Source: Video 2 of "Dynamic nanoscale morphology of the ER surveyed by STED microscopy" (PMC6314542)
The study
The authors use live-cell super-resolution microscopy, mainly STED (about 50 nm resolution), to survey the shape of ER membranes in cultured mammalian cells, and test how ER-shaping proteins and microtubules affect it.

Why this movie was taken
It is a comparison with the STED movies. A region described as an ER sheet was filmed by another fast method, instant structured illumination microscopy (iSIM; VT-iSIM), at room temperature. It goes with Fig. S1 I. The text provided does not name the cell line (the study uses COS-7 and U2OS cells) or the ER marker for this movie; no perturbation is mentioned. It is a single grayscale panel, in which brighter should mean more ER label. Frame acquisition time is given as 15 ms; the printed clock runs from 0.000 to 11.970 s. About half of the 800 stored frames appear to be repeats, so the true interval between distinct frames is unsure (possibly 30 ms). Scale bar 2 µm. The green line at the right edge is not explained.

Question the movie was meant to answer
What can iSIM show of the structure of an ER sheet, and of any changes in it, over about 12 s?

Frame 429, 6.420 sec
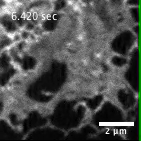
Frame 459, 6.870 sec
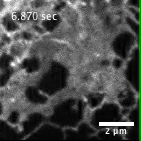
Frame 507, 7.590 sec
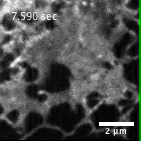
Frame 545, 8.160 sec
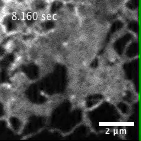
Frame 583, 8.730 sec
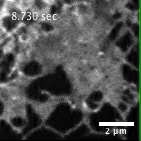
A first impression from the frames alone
An open tubule-bounded gap fills with a fine lattice of strands and small holes, then looks more like perforated sheet. Seen: the gap is clearly open at about 5.8 s. From about 6.15 s a strand enters it. By 6.4-6.9 s it is speckled with faint internal strands, by 7.2-7.9 s several fine strands cross it, and by 8.5-9.5 s the area is a cluster of small holes that partly fill. Inference: sheet may advance by building a dense tubule mesh inside a polygon and then filling its holes, rather than by a smooth edge moving forward. The notes mention only that fine holes here later fill. Dense tubule clusters are known in other work. What would be new is a gap-to-lattice-to-sheet sequence followed at about 30 ms. Alternatives are tubules stacked at several depths, or ER drifting into focus.

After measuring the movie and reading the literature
One ER gap splits, then mostly closes
In one cell, one open gap of about 1.25 square micrometres at the edge of an ER sheet was crossed by thin ER strands, split into two or sometimes three pores and lost most of its open area within about five seconds, while a neighbouring gap that was also split opened up again.

Limits first. This is one gap in one cell in a single focal plane. The tests that the mechanism needs (z-stack, lumenal marker, atlastin or reticulon loss) cannot be run here, and 1 of 3 split gaps went against the proposed sequence.

What is seen. At the lower right margin of the sheet a gap of about 1.25 µm² is open at 5.4-5.85 s. From about 6.0 s a bud grows from the sheet edge into it and by 6.6 s encloses a pore. Further strands cross. Open area falls to 0.57 µm² at 9.0 s and to about 0.2 µm² from 10.5 s, whatever reasonable smoothing or threshold is used. Local label rises while the wider region, the whole field and the polygon below do not, so this is not bleaching or scaling, and it is far above noise.

What was overstated. The 'fine lattice' is two pores, sometimes three; the third depends on the threshold. The end state is only partly sheet-like: 64% of the gap exceeds half sheet level but 42% exceeds 0.7, against 97% in true sheet, and some of it dims again by 11.1 s. A quarter of the gap was lost because a bounding wall swept inward.

Does sheet advance this way? A second pore at upper right shrank from 0.42 to 0.05 µm², leaving shallow dimples. The gap next door was split at 7.3 s and its sheet-side pore then grew to 0.58 µm². So 2 of 3 mostly closed; splitting does not commit a gap to filling.

Depth. Strands are as sharp as lone tubules in the same frames. A straight band crossing two gaps looked like a tubule passing over the sheet, but the bridge between them dims rather than brightens. Neither result replaces a z-stack.

In print. The paper uses the movie only to compare methods, with a still in Fig. S1 I; Fig. 1 does not show the event. Fig. 5A proposes loops at a sheet edge that shrink to nanoholes. Domain splitting by new tubules and ring closure are described in the tubule network. What remains is a single measured live example at a sheet margin, of modest interest.

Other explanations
1. ER at other depths stacking over or drifting into the plane, 0.2. Decisive test (z-stack) cannot be run. For: single plane; filled area dimmer than sheet; pore floors raised to 0.1-0.3, although blur of small pores does the same. Against: strands as sharp as in-focus tubules; bud continuous with the sheet edge. Overlay test: if the straight band across both gaps at about 7.0-7.3 s were an overlying tubule, the bridge between the gaps should brighten; instead it dims to 0.57 of sheet at 7.08 s and recovers by 7.26 s. That does not show an overlay, and is itself an unexplained brief slit or thinning.
2. Sheet sliding in or walls squeezing as the sole cause, 0.07. For: 24% ends outside the wall. Against: strands appear inside while the sheet edge at y 95-100 is still near its place.
3. End state is a dense tubule cluster rather than sheet, about 0.4, compatible with the best explanation; the lower brightness (0.80) and iSIM resolution leave it open.
4. Noise, bleaching, repeated frames or scaling, under 0.02.

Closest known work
Nearest opened: PMC6314542 (source), Fig. 5A: loops at a sheet edge shrink to nanoholes. Same geometry; theirs is a schematic for making holes.
PMC11494354 (opened in passages): in the ER tubule network, new tubules split domains and loops shrink until they vanish. Same two steps; tubule network, not a sheet margin.
PMC5021524 (opened in passages): tubule-to-sheet conversion on loss of lunapark. Same direction, no single gap followed.
Nixon-Abell 2016 (PMC6528812, not available; known through the source text): dense tubule matrices that look like sheet; bears on the end state.
PMC8355327, PMC6395764: abstracts only.
Left as new: one live example at a sheet margin, with areas over time. Searches covered titles and abstracts of the open collection only.

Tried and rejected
A fixed-threshold mask leaked into the lower polygons and its numbers were discarded; the 'left poly' mask of a check also leaked and is not used. 'Three pores' was not robust to depth threshold or smoothing, so the claim was narrowed to two, sometimes three. The straight band was first read as a possible overlying tubule; the bridge dims instead of brightening. Second closing pore (upper right): 0.42 to 0.05 µm² over 6.15-7.95 s, but shallow dimples (0.09-0.15 µm², floor 0.45-0.63) are still found near it until 9.0 s and another small hole lies beside it, so it is a partial example only. Bleaching and focus change do not match in time or place.

